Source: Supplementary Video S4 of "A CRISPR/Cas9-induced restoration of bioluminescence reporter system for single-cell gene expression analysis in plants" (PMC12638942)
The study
The authors build a luciferase reporter for following gene expression in single plant cells. Arabidopsis plants carry in their genome LUC40Ins26bp, a firefly luciferase gene with a 26-bp insertion (frameshift and stop codon) meant to inactivate it, driven by the constitutive CaMV35S promoter. CRISPR/Cas9 constructs targeting the insertion are shot into leaf cells on gold particles; an indel there could put the gene back in frame.

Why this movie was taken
It is the single-cell monitoring experiment. Detached leaves of line #28-3, grown in 12 h light/12 h dark before transfection with CRISPR/Cas9 constructs, float on luciferin medium. Single panel: a bright-field image first, then hourly bioluminescence images (white on black; 150 s exposure; display range 1920–7000), taken with an EM-CCD camera. Light reports luciferase activity, which also depends on luciferin, ATP and oxygen. Printed number: hours from the start of constant light, about two days after transfection. Scale bar 2 mm.

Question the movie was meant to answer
Is there luciferase light from individual cells of the leaf, where, and how does it behave over about a week?

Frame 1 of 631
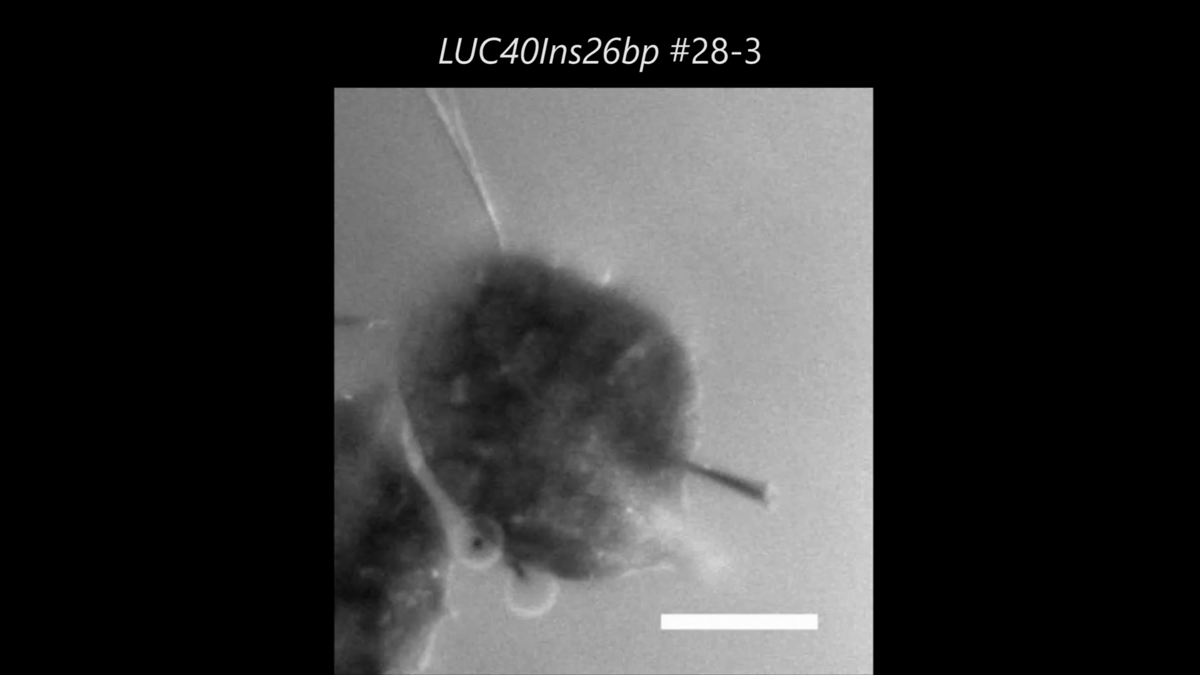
The system is a detached Arabidopsis leaf, about 4 mm across, whose cells all carry the same silent reporter. The CaMV35S promoter should drive LUC40Ins26bp transcription throughout the leaf, but the 26-bp insertion shifts the reading frame and brings in a stop codon, so ribosomes should make only a truncated, inactive protein. In cells that received a gold particle and expressed Cas9 and its guide, the insertion can be cut. Error-prone end joining, which works in non-dividing leaf cells, may then leave an indel. Because 26 is two more than a multiple of three, gaining one base or losing two could restore the frame, provided no stop codon remains in it. Such a cell would make luciferase and emit light using luciferin, ATP and oxygen, against dark neighbours.

About a day and a half after bombardment, the leaf is a largely intact, dense blade with part of another leaf beside it. The paler tissue tapering away from one edge is probably the petiole base, which is pale in other leaves of this kind. The dark, thin rod beside it, about 1 mm long, is probably a marginal trichome caught in the water surface, since it is much too narrow for a petiole. Bright-field contrast comes from absorption and scattering, so this image maps the tissue but cannot show whether any cell has been edited or makes luciferase.

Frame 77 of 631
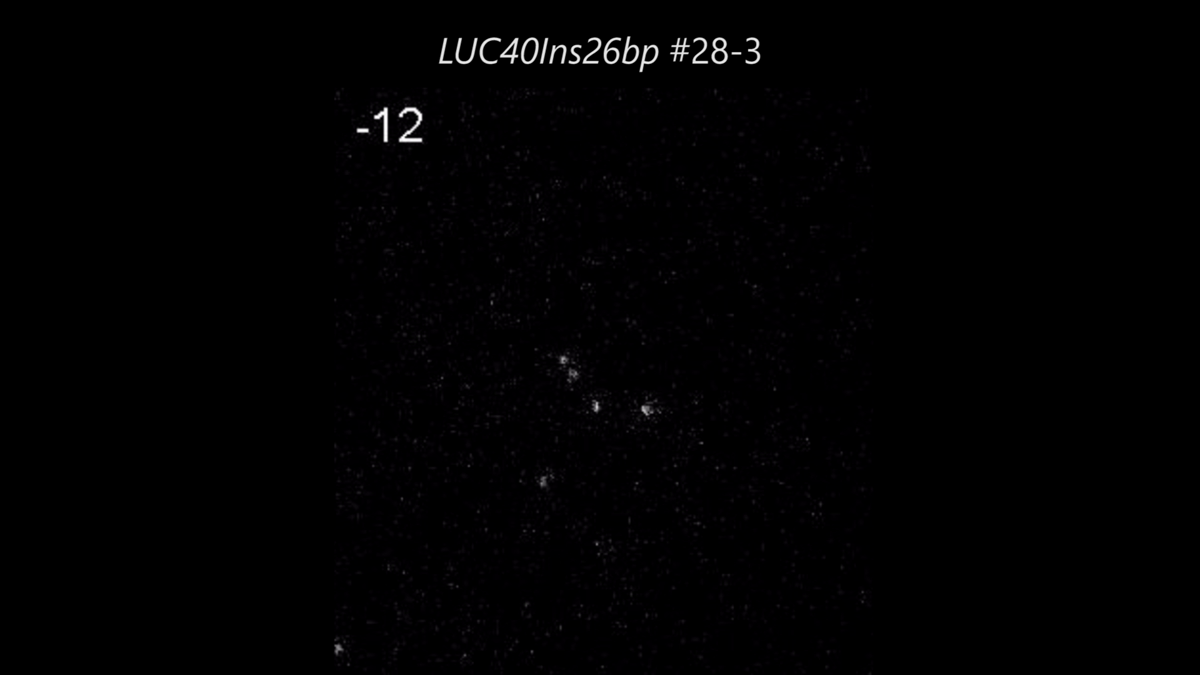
A few scattered cells in the leaf are probably already making working luciferase while the rest stay dark. Five compact sources shine inside the blade, with a fainter one toward its edge and another in the neighbouring leaf. Since every cell carries the 35S reporter, leaky activity should glow diffusely across the blade, so isolated spots fit rare frame restoration in cells hit by gold particles. Cas9 cutting, repair, transcription and translation would all have to be complete in those cells by now.

Each spot is about 0.1 mm wide at half its brightness, fading out over 0.15 to 0.2 mm. Mature Arabidopsis pavement cells cover 1,000 to 10,000 square micrometres (PMC5605191), so the largest would be about as wide; one cell blurred by tissue and optics is likely, but a small cluster is possible. The paired spots lie about 0.2 mm apart, suggesting separate editing events. Because this is the first luminescence image, at −12 h and about 1.5 days after transfection, it does not show when the cells turned on, and weaker emitters may fall below the display cutoff.

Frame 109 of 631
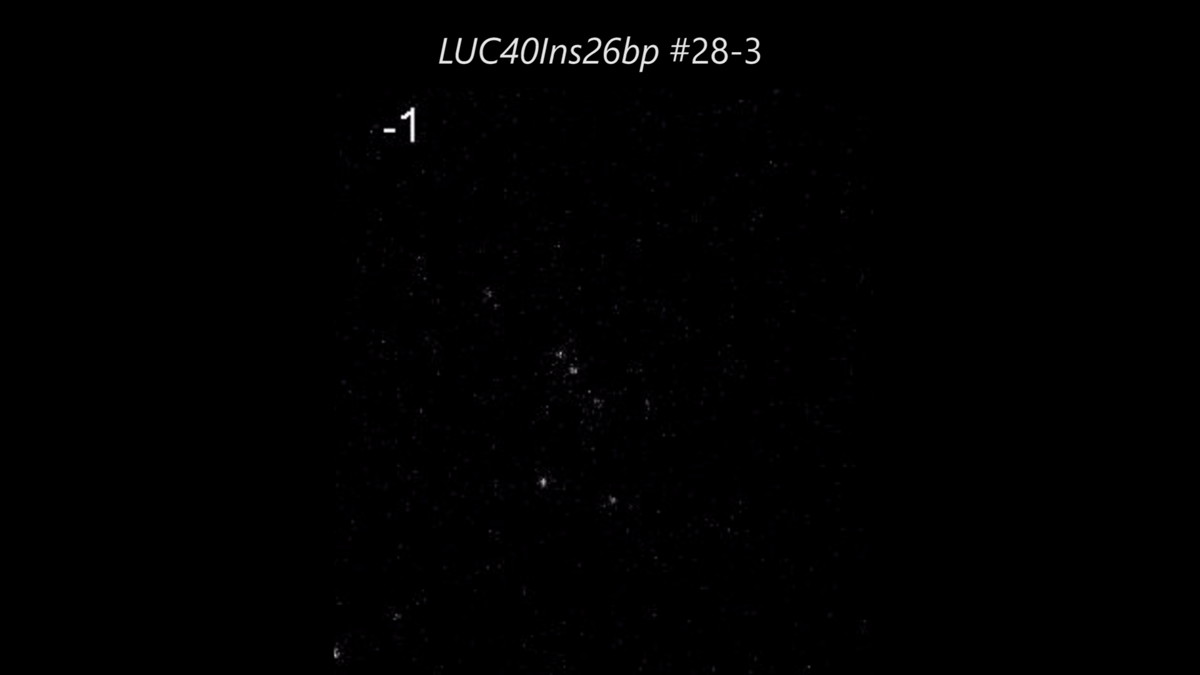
Individual edited cells are now following separate courses: some losing luciferase light while others gain it. The bright cell to one side of the central group peaks at −11 h, holds until about −8 h, then fades nearly to background by −1 h. The source between it and the close pair drops sooner, by −10 h, and stays faint apart from a brief flare at −4 to −3 h; the pair dims later. The faint edge source falls to background by −5 h. Meanwhile two sources become distinct from about −6 to −5 h and persist. The one between the centre and the blade edge builds up gradually from a weak glow, but the lower one, in the same half as the faint edge source, gave no steady light before −6 h, so it probably began making enzyme during the recording. The lone lower cell keeps shining, with flicker.

Opposite trends within one leaf argue against a shared cause such as luciferin running out. Late risers may have repaired the frame later or only now accumulated enough enzyme. An edit is permanent, so fading probably means reduced luciferase synthesis against rapid turnover, falling ATP, or death of a particle-wounded cell; crossing the display cutoff exaggerates each change.

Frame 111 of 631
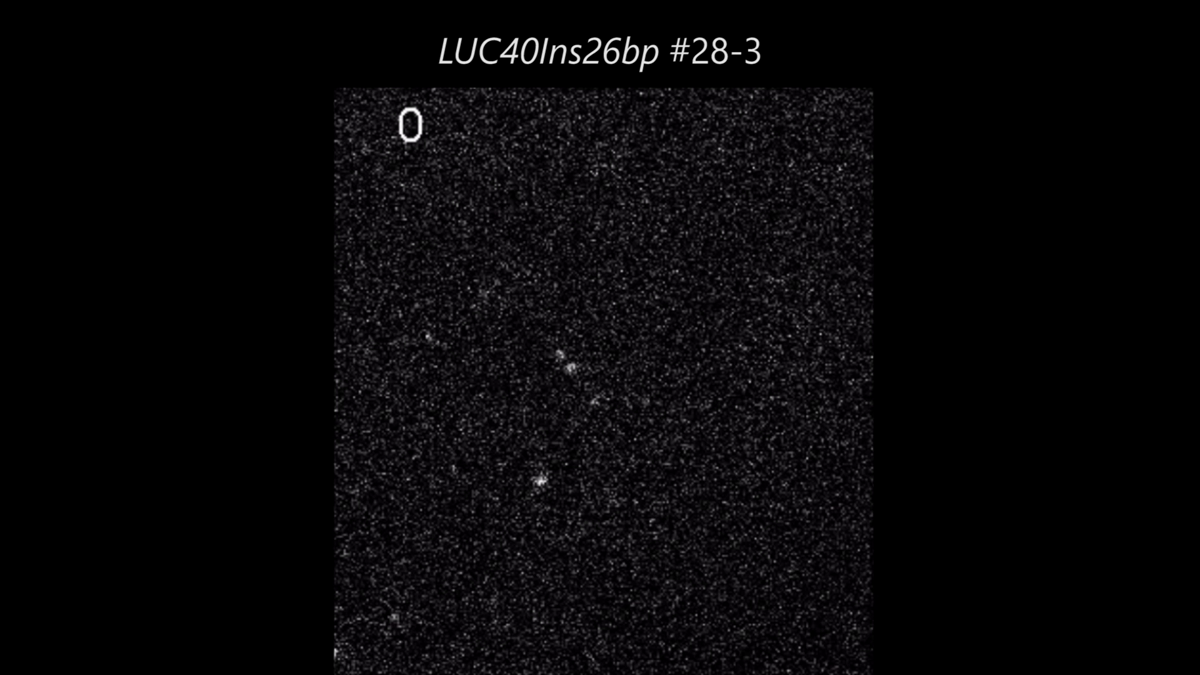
The edited cells have not clearly changed course in this hour. The close central pair and the lone lower cell still stand out, so they still contain active luciferase with enough luciferin, ATP and oxygen to emit. The fainter source beside the pair also remains, but the weaker cell near the lone lower one is no longer distinct; its light may simply be buried in the noise, so this is not evidence that it switched off.

The grain that now fills the whole field is not the silent reporter turning on. Luciferase, or delayed light from chlorophyll after illumination, should follow the leaf outline, whereas this extends evenly to the image borders, so stray light, camera background or video compression is more likely. A small new speck toward the blade edge needs to persist before it counts as another edited cell.

Time 0 marks the start of constant light. Photosynthesis could now alter ATP and oxygen supply, but one image cannot show any such response.

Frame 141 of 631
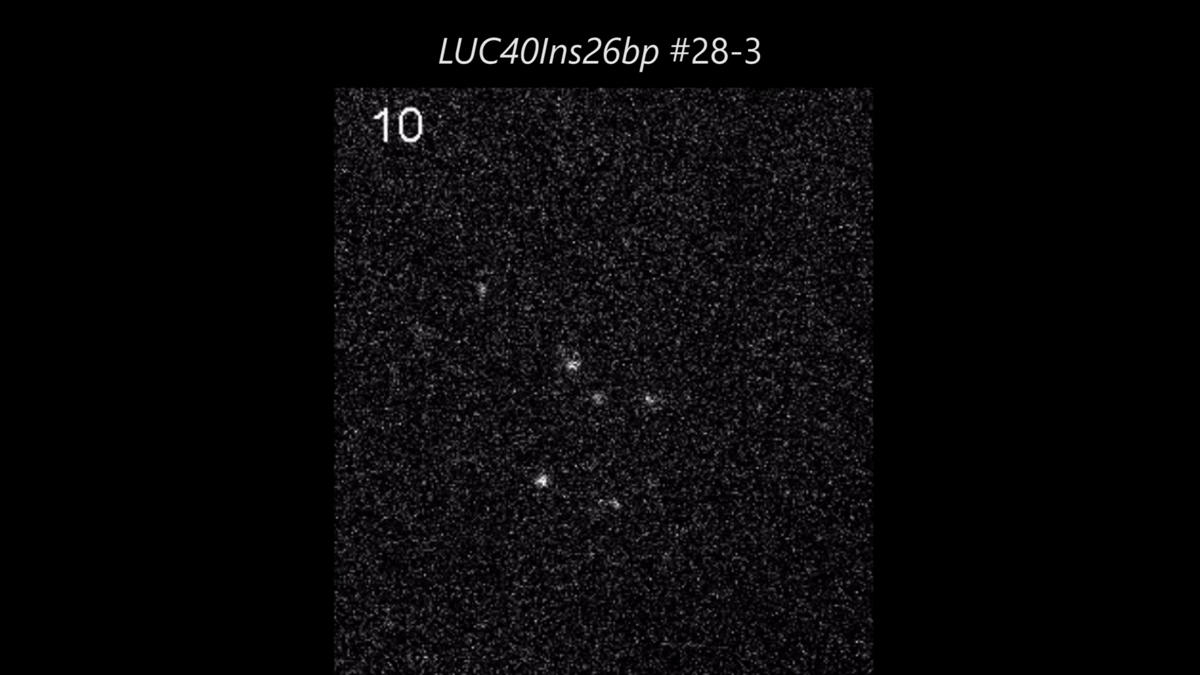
Edited cells that had dimmed are emitting again, without the leaf brightening as a whole. The cell beside the central group, nearly lost by −1 h, is clear again at 2 to 4 h, weakens by 6 to 8 h and remains visible at 10 h. Its return in the same place makes the cell death I suggested earlier unlikely for this cell. Its edited gene was probably still present while luciferase output fell and recovered.

Within the close pair, the inner member brightens by 8 h while its partner stays weak, so even neighbours differ. The cell between centre and blade edge nearly disappears at 3 to 4 h and is distinct again at 8 to 10 h. The weak cell near the steady lower one also reappears, though near the noise.

Constant light may have restored ATP through photosynthesis, but that alone does not explain such different timing. Cell-specific changes in synthesis, or clock effects on metabolism, are possible; one recovery does not establish a rhythm. The edge speck recurs faintly, making a weak emitter plausible.

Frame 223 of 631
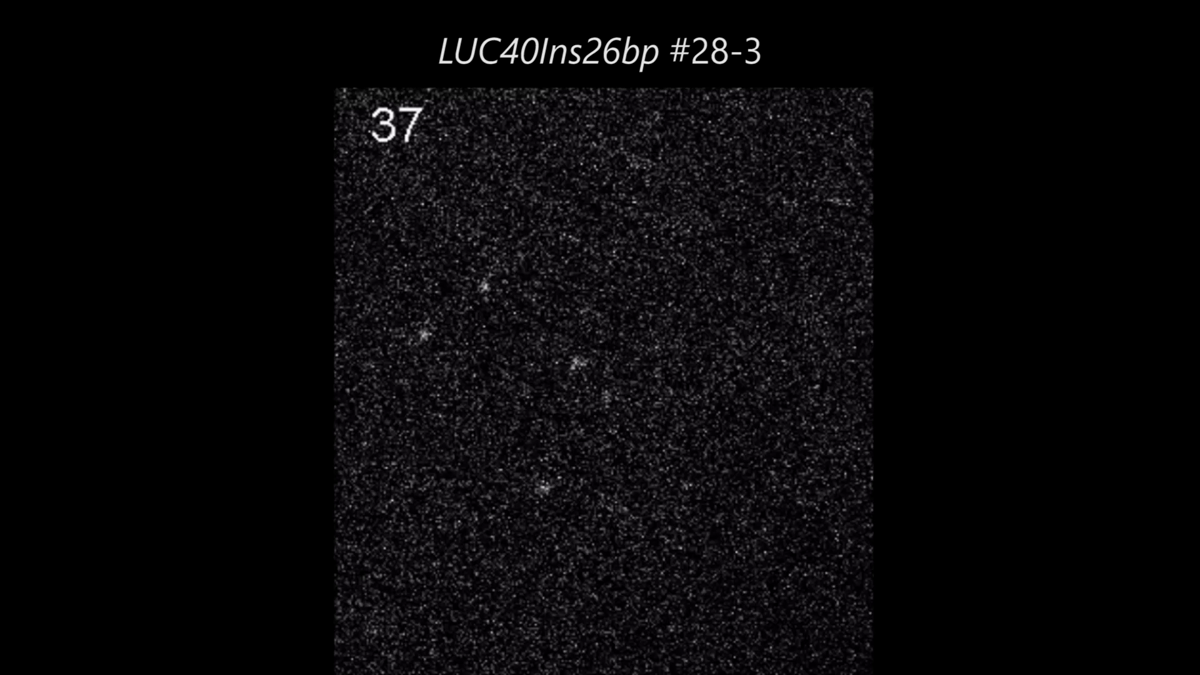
The edited cells keep rising and falling on separate schedules, so luciferase light depends on each cell's changing state as well as on its permanent edit. The cell beside the central group roughly doubles to a peak at 11 to 13 h, stays clear until 34 h and then drops into the noise by 35 to 37 h. The close pair becomes effectively single: its outer member fades from 0 h and is almost lost by about 17 h, while the inner member, only 0.2 mm away, stays bright. The cell between centre and blade edge is weak at 15 to 22 h, strong at 27 to 34 h and still clear at 37 h. The source next to the pair is clearest at 28 to 35 h, then fades.

The lone lower cell, which I called steady, falls to about a third of its earlier light by 23 to 29 h and partly recovers. The edge speck is distinct from about 33 h, strengthening the case for a real emitter.

Repeated recovery in place indicates surviving cells, probably with shifting luciferase synthesis against turnover, or changing ATP. Circadian control is possible, but intervals differ between cells and weak signals cross the display cutoff, so no shared 24-h rhythm is evident.

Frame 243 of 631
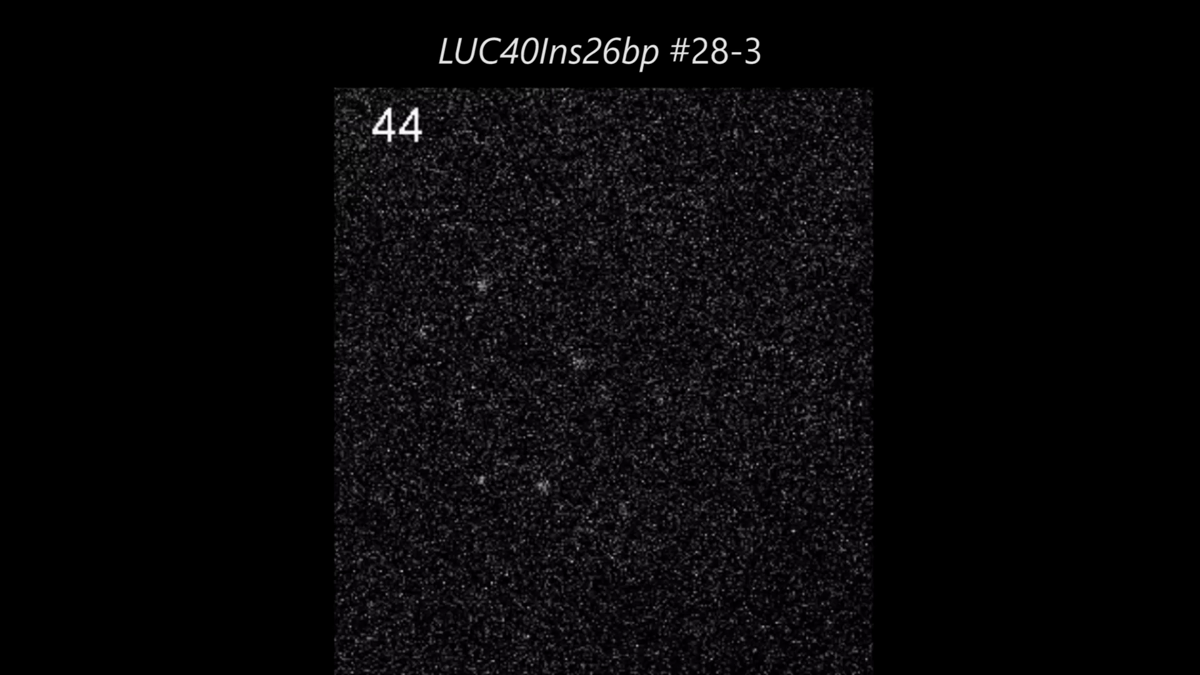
The edited cells continue to emit independently, and the clearest trend is a brief recovery in the cell beside the central group. This cell becomes faintly visible at 38 h, is brightest at 39 h, weakens by 42 to 43 h and is lost again at 44 h, so its absence at 37 h did not mean it had died. Meanwhile the nearby pair member does nearly the opposite, weak at 38 to 40 h and stronger at 42 h. The edge cell stays distinct through 40 h and then declines, which supports it as a real emitter, while the cell between centre and edge glows throughout.

Changes over one to three hours are fast for new transcription alone, so ATP supply or loss of active luciferase may contribute, but so few photons arrive that part of this is noise. The lone lower cell dims and returns by 44 h. The compact spot beside it appears only at 44 h, so it cannot yet be counted as a newly edited cell.

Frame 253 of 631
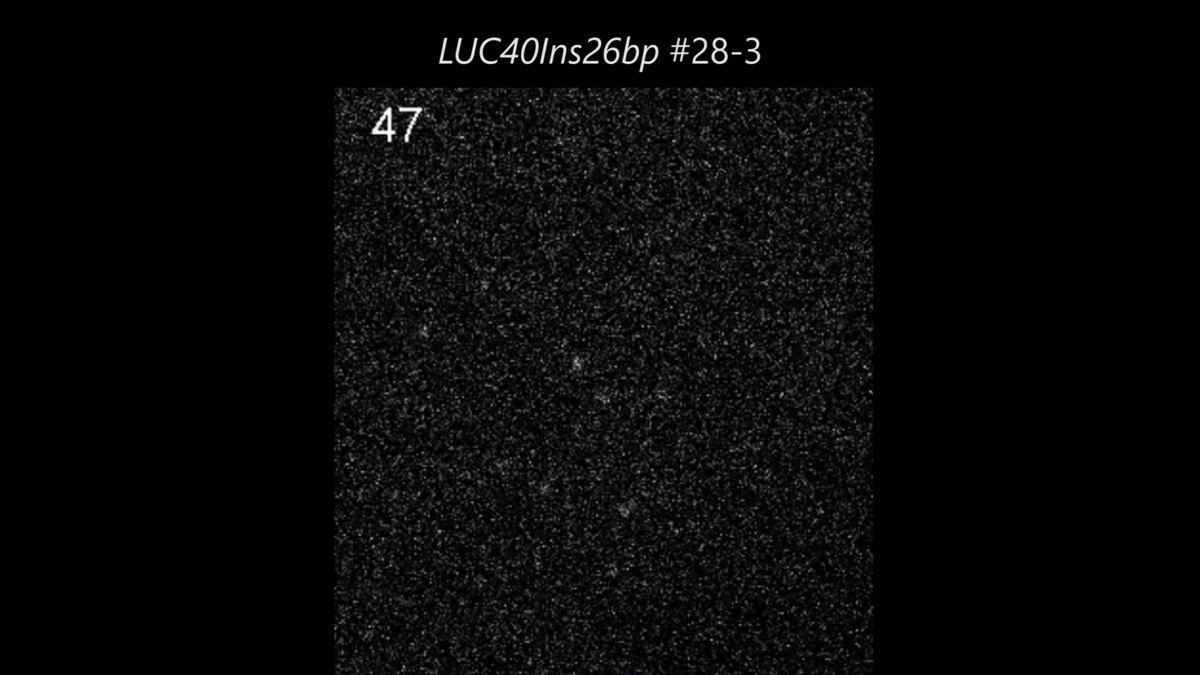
The edited cells keep diverging, and the clearest change is the loss of light from the cell between the centre and the blade edge. Distinct at 44 h, it is faint at 46 h and barely above the noise at 47 h. The edge cell and the brighter pair member stay visible, so a leaf-wide shortage of luciferin or oxygen is unlikely. A fall in this cell's ATP or active luciferase is more plausible, and since it has recovered before, fading need not mean death.

The lone lower cell also weakens, while the weaker cell near it becomes clearer by 47 h. Faint light returns from the source next to the pair and from the cell beyond it, but in one image near the noise this only hints at recovery.

The compact spot beside the lower cell is gone at 46 and 47 h, so it was probably noise. A different faint patch nearby appears at both times and could be another weak emitter.

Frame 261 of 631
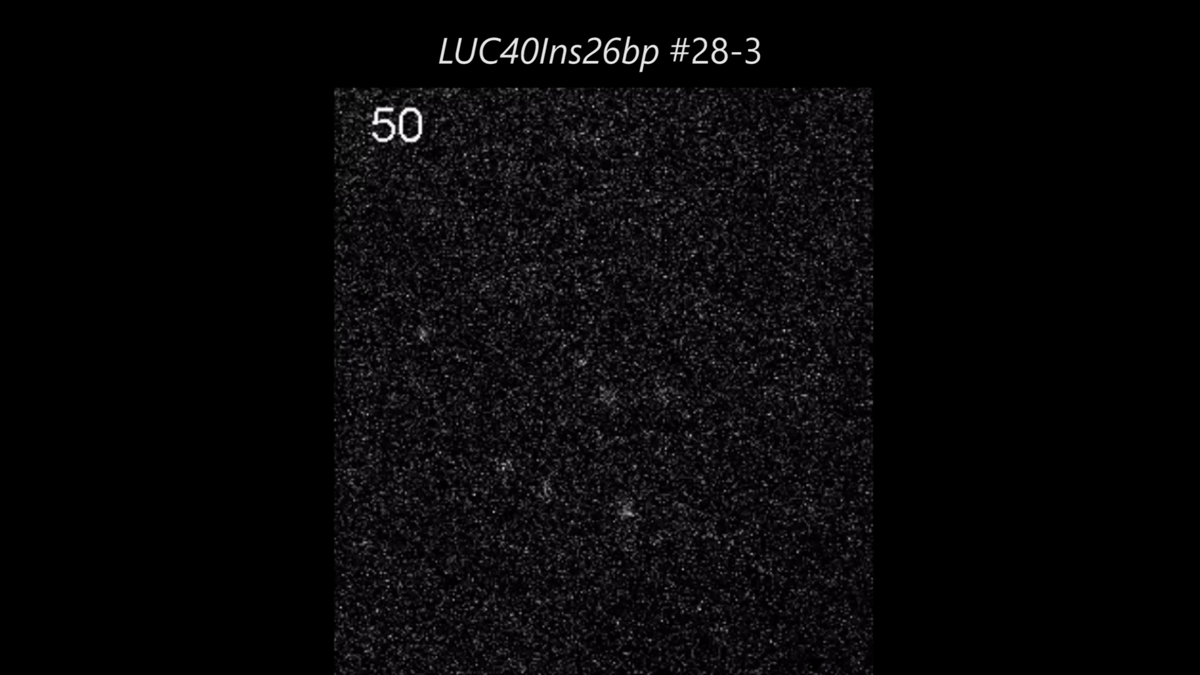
A third lower cell has switched on luciferase. It lies on the edge-cell side of the lone lower cell, about 0.6 mm away, where the faint patch was at 46 and 47 h; no light came from it before about 44 h, and it is now distinct at 48 h and detectable to 50 h. A late repair of the frame, or a cell that only now makes enough enzyme, could explain so late a start, nearly four days after bombardment.

Two edited cells that had gone dark, the source next to the central pair and the cell beyond it, have also regained light. Both brighten at 48 and 49 h and stay detectable at 50 h, so the hint at 47 h now looks like real recovery. The edited gene and the machinery to express it therefore probably survived the dark spells.

The brighter pair member declines from 47 to 50 h while these neighbours emit, again arguing against one shared limit. Falling ATP or lost active enzyme could explain this; a related beetle luciferase has a half-life of about 10 h (PMC12235419), so turnover alone seems slow. The lower source farthest from the edge cell weakens and returns, but each image samples only 150 s, so this may be photon noise. The edge cell persists, whereas the cell between centre and edge stays indistinct.

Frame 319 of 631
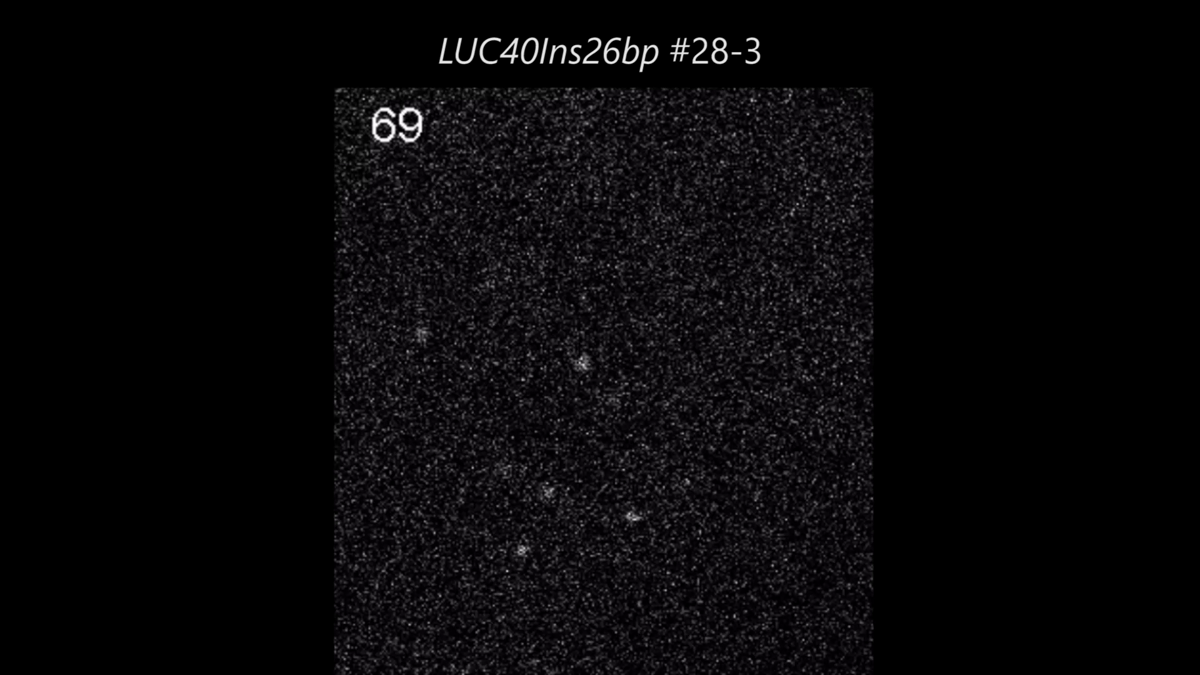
The edited cells trade places in brightness, now as slow trends lasting many hours. The central cell nearest the edge cell, lost in the noise at 53 h, reappears faintly at 56 h and climbs from about 59 h to become one of the strongest emitters at 69 h. Several samples run the same way, which fits luciferase accumulating as synthesis outpaces its turnover better than it fits photon noise. Its central neighbour is clear from 56 to 64 h and weak by 69 h, so luciferin shortage across the leaf is again unlikely.

The lower source farthest from the edge cell is strongest from 53 to 60 h, sinks at 63 to 67 h and partly recovers, just as the next lower cell peaks at 62 to 65 h. The third lower cell, which switched on at about 48 h, stays lit throughout and is brightest near 57 to 59 h, so it is a lasting emitter. Unsynchronised clocks could produce such offset timing, as reported for single cells in duckweed, but one rise per cell cannot show a rhythm.

The edge cell persists. A compact spot below the group appears at 68 h and is clear at 69 h, in a place that gave no light before. It could be a late-starting edited cell, but must recur.

